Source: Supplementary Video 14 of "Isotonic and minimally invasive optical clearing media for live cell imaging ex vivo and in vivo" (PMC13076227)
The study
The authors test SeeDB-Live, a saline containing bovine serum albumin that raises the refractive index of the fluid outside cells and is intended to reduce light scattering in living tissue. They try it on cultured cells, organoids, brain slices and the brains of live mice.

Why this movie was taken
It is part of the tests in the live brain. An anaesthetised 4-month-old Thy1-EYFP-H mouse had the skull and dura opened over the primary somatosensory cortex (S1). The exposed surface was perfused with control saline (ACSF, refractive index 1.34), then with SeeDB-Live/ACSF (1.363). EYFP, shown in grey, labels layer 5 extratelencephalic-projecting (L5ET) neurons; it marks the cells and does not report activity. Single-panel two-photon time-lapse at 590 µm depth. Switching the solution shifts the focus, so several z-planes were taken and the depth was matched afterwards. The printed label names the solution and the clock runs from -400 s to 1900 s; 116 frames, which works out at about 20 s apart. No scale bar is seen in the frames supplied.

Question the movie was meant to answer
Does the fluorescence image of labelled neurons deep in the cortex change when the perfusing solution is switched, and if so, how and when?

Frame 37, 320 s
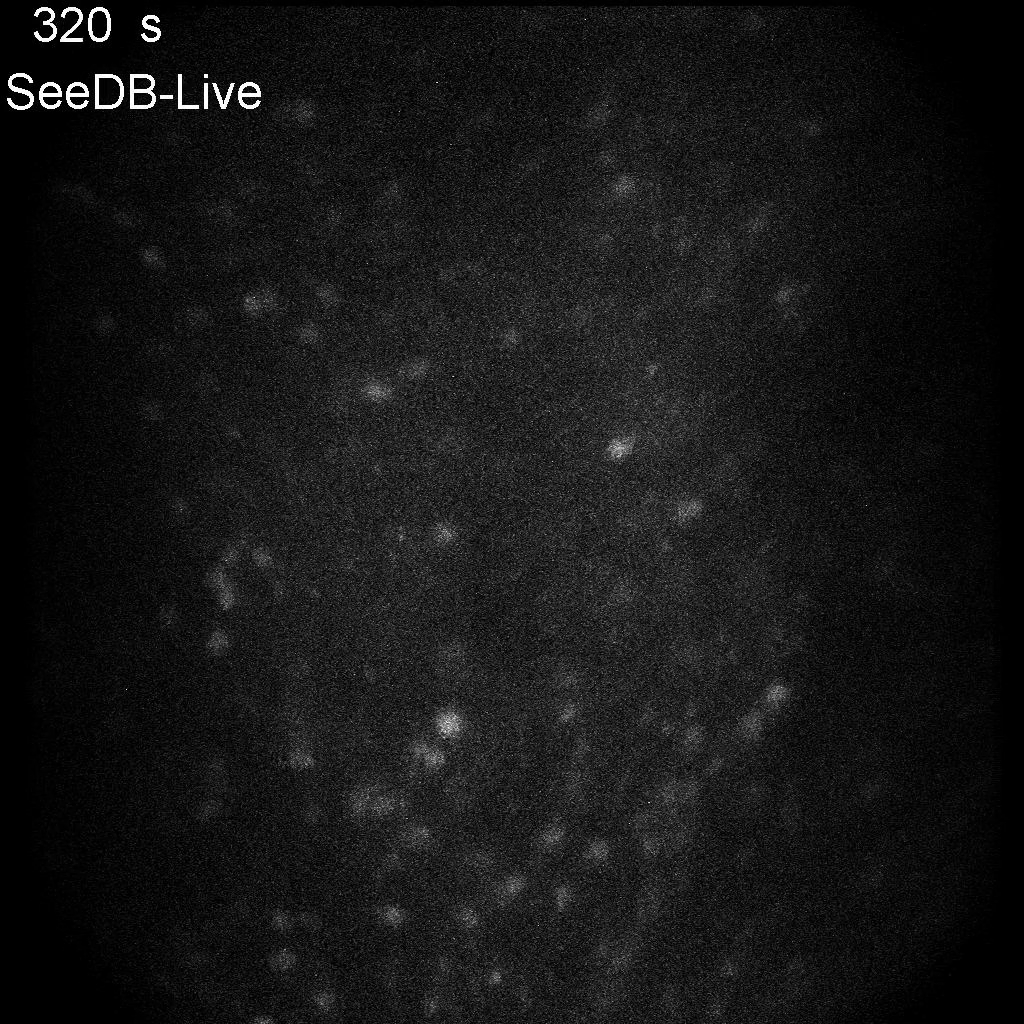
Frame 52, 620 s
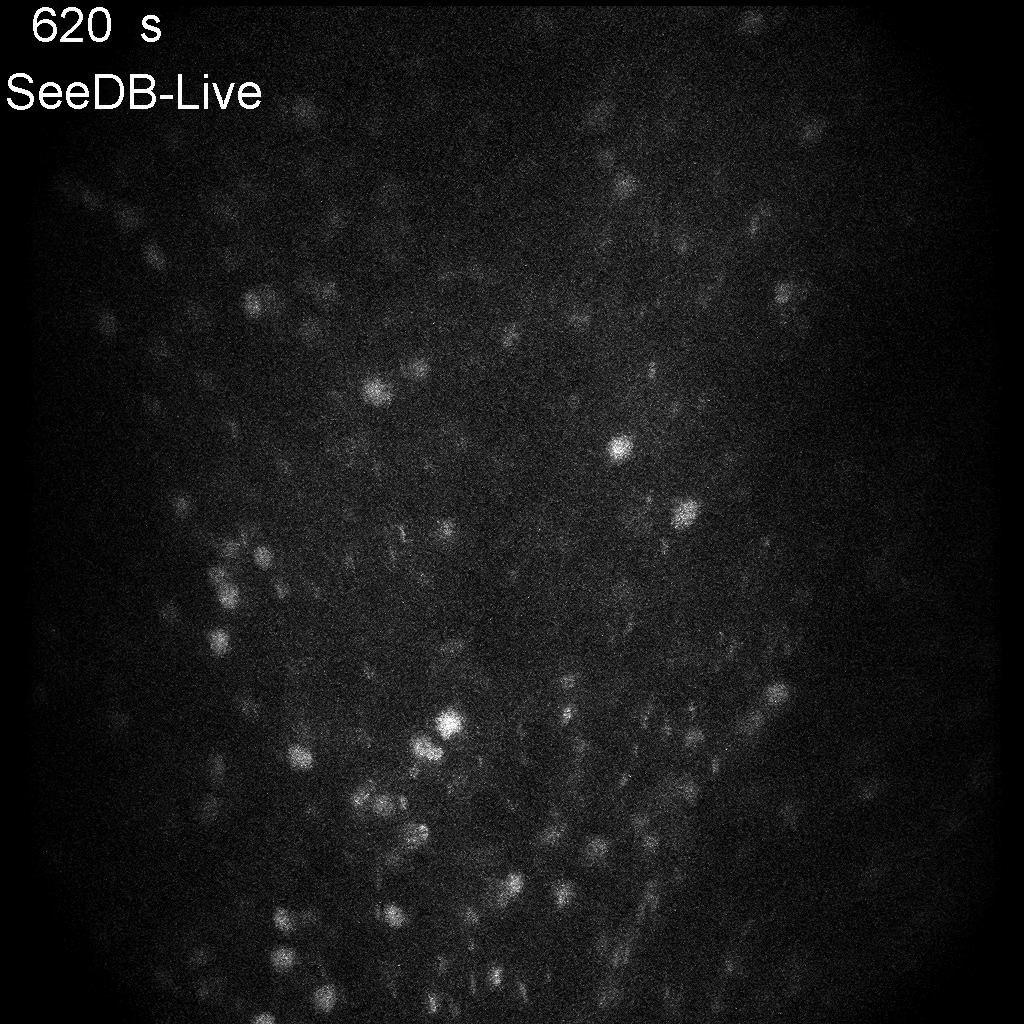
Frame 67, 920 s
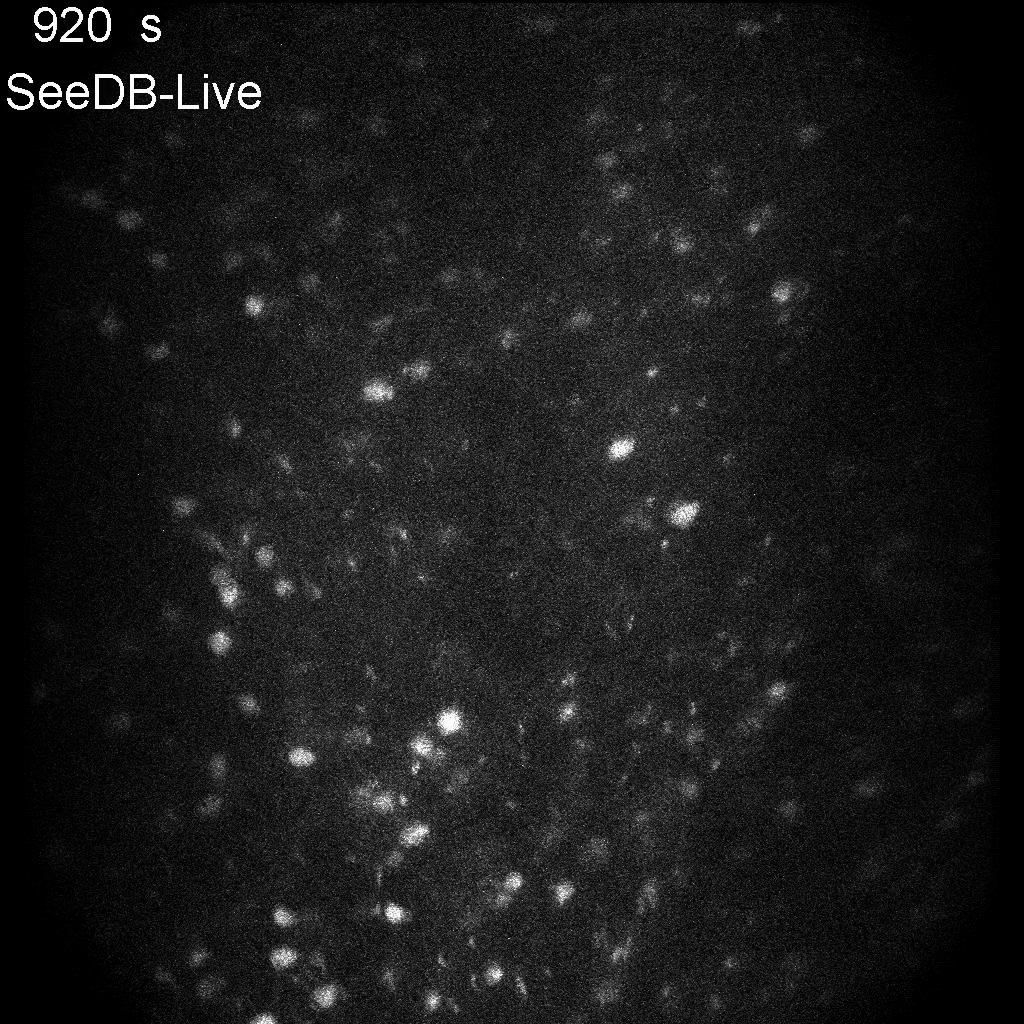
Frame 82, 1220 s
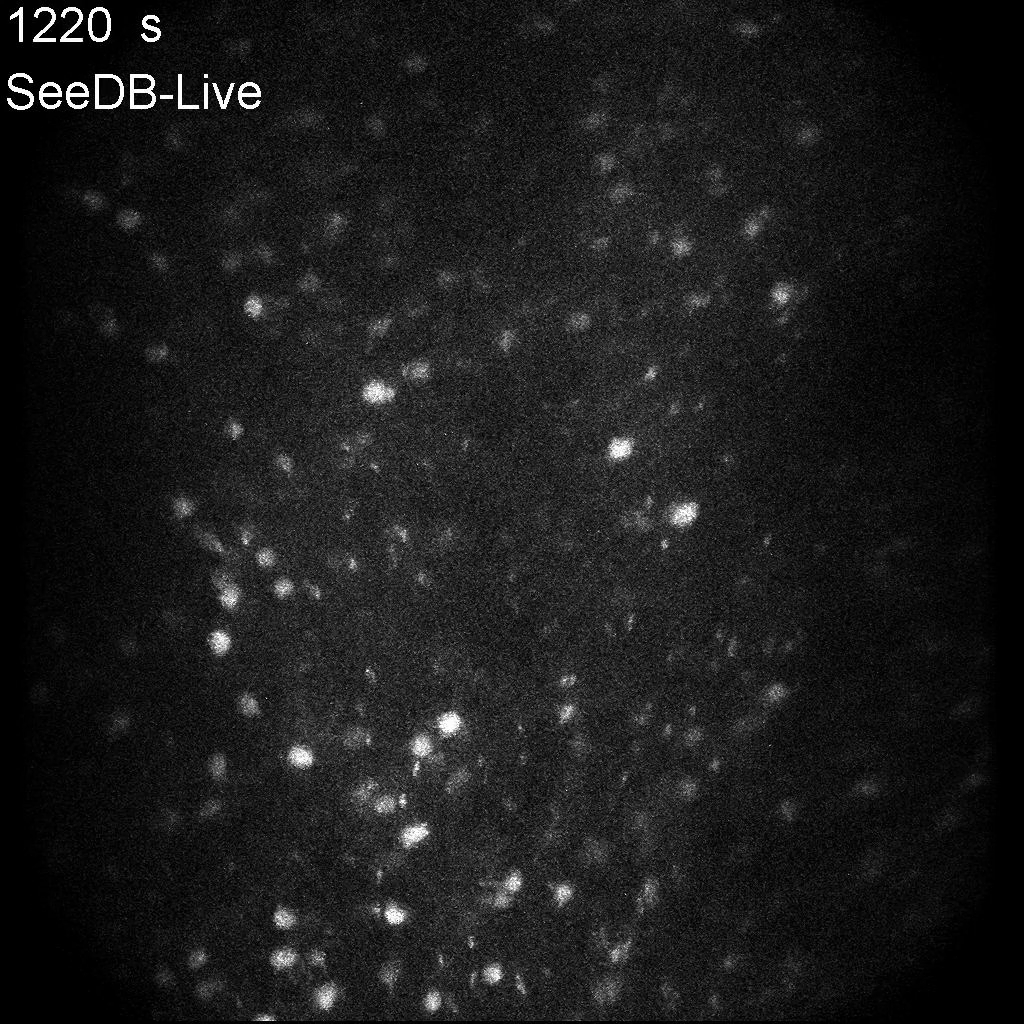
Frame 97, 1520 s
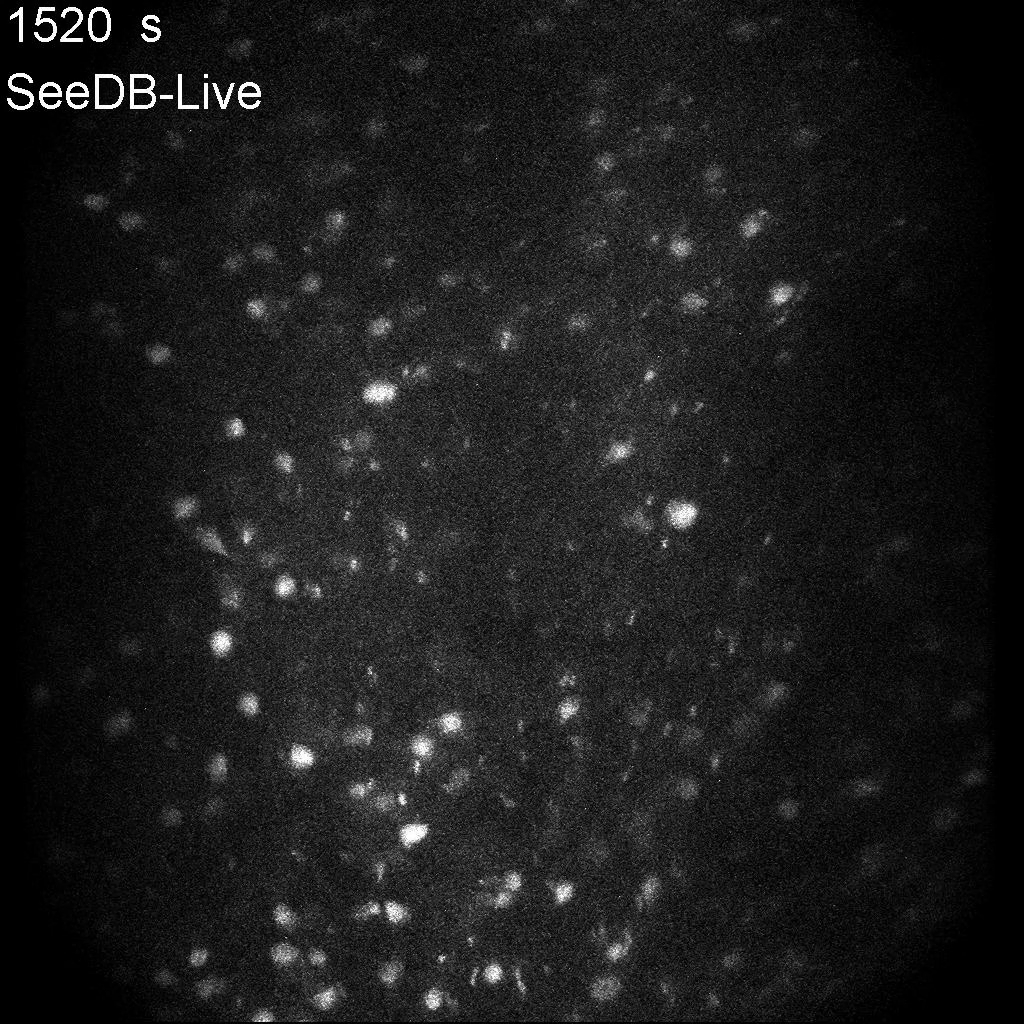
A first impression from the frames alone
The gain stops too early for simple one-way diffusion of albumin. Basis: the contrasts in the earlier notes (about 1x at 240 s, 2x at 620 s, almost 3x at 920 s, then near plateau). If light loss is exponential in uncleared depth and the cleared depth grows as the square root of time, log contrast should be linear in root time. The two early intervals give nearly the same slope, about 0.07 per root second, although the abrupt 360 s step contributes to the first. Extending that slope to 1900 s predicts a further gain of about 2.5-fold or more, and even a slope with the step removed predicts well over 1.5-fold; the frames show only a small further rise. Inference: entry may reach steady state through loss to perivascular or interstitial routes, the useful clearing may be shallow, improved focus may dominate the rise, or drift and display saturation hide continuing gain. This makes the plateau informative instead of merely an endpoint.

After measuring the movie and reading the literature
Clearing gain slows, but not from halted diffusion
Deep neurons brighten fast and then slowly after the clearing fluid arrives, but the fast part begins in an out-of-focus dip with the imaged plane still changing, and the authors' own graph of the same experiment keeps rising to one hour, so the slowdown does not show that albumin stopped entering.

The reader saw deep neurons brighten steeply to about 920 s and then little, and argued that one-way diffusion of albumin should have kept the gain climbing. The slowdown is real in this movie: 138 of 146 sites found on the ACSF image rise faster, in log contrast per root second, before 920 s than after, and 136 of 146 still do if the fit starts at 400 s. As a group the early line overshoots the end 2.1- to 2.4-fold. Clipping does not explain it.

The test that would settle the cause, axial-maximum brightness from raw z-stacks, cannot be run here. The substitute went partly against me. If the break were only recovery from the switching dip, sites that never dipped should lack it; 51 of 146 had not dipped at 240 s, and they break as well (0.045 to -0.004). Thirty sites chosen for late steadiness stay at about 2.1 after 1200 s. A real deceleration is therefore not excluded.

What survives is narrower. The early slope is not a clean clearing rate. At 240 s, 108 of 146 sites are still dimmer than in ACSF, and spots are broadened until about 360 s. More deeply dipped sites rise more steeply later (Spearman -0.55). The pattern of bright sites correlates 0.14 with the final pattern at 100 s and 0.97 at 1100 s, settling as the slope breaks. That this is axial shift, and that it causes the break, is inference.

The source paper reaches further in time. Fig. 4j follows the same neurons to 60 min: about 2.0 at 20 min, 2.3 at 30, 2.6 at 40 and 2.95 at 60. It slows after 20 min but does not stop, and lies close to a root-time line from the origin. Diffusion with a literature value for ovalbumin, 16 µm²/s, scaled to the last point, gives 2.26 at 1900 s and a half-depth of 229 µm, against about 2.3 and 200 µm in Fig. 4j and 4c. This is consistency only. Against it, the movie's sites fall below their own ACSF-anchored lines in 106 of 146 cases, median 0.83.

Slices also slow, but their thickness sets a ceiling.

Verdict: slowdown confirmed and already plotted by the authors; the inference that diffusion ends too early is not supported. A loss term by 32 min remains possible, about 12-15%.

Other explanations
(a) Albumin approaches steady state through CSF or perivascular loss. For: late-steady sites are flat (30 of 146); tagged BSA is gone at 24 h and the paper names CSF dilution. Against: Fig. 4j still rises between 30 and 60 min; the 1 h depth profile looks like free diffusion. About 15%.
(b) Useful clearing is shallow and saturates. For: tracer is mostly in the top 200-300 µm. Against: continued rise in Fig. 4j. About 12%.
(c) Continued drift of plane hides later gain. For: after 940 s total brightness follows pattern agreement (r=0.66); sites move in opposite directions; rolling maximum rises. Against: 30 late-steady sites are flat, though they were chosen for steadiness. About 45% as a contributor.
(d) Clipping or nonlinear display. The break remains in 109 unclipped sites; nonlinear display untestable. About 5%.
(e) Bleaching offsets late gain. ACSF contrast is flat for 400 s; untested later. About 5%.

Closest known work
Nearest: PMC13076227 (source, opened). Same experiment; Fig. 4j already plots a slowing but continuing rise. Left as new: only the per-site demonstration that the early slope is contaminated by the switching dip and plane change, a caution and not biology.
PMC5578736 (opened at passages): tracer entry from the mouse cortical surface follows diffusion in relative depth; uses 1.6e-7 cm²/s for ovalbumin (from Tao & Nicholson 1996) and says absolute depth is off, probably from clearance or barriers. Same question; differs in tracer, route and lack of optical gain.
PMC9094757 (opened at passages): only cites Tao & Nicholson 1996, which I did not open.
PMC13104990 (opened at passages): disputes the optimal index; no in vivo kinetics in the passages read.
PMC5144134, PMC7280526: listing only, not opened.

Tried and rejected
Clipping as the cause: break persists in 109 unclipped sites. Site choice: three sets all break, with end gain 2.8 to 4.5. Dip as sole cause: rejected, 51 of 146 non-dipped sites break too. Bright-in-ACSF unclipped subset (n=17): also breaks, 0.054 to 0.012. Local background: 1.33-fold at the end, matching its own 240-920 s extrapolation (1.32), but steepest at 620-920 s and a weak gauge because of zero clipping. Linear versus quadratic index-mismatch models: nearly the same time course. Slices: stripe contrast in mid cortex 4.8 before, 18.7 at 900 s, 28.7 at 1800 s, 32.9 at 3600 s, with stripes outside the slice steady near 100-102 (control); slice GCaMP median 12 to 63, flat after about 1200 s, with focus drift.

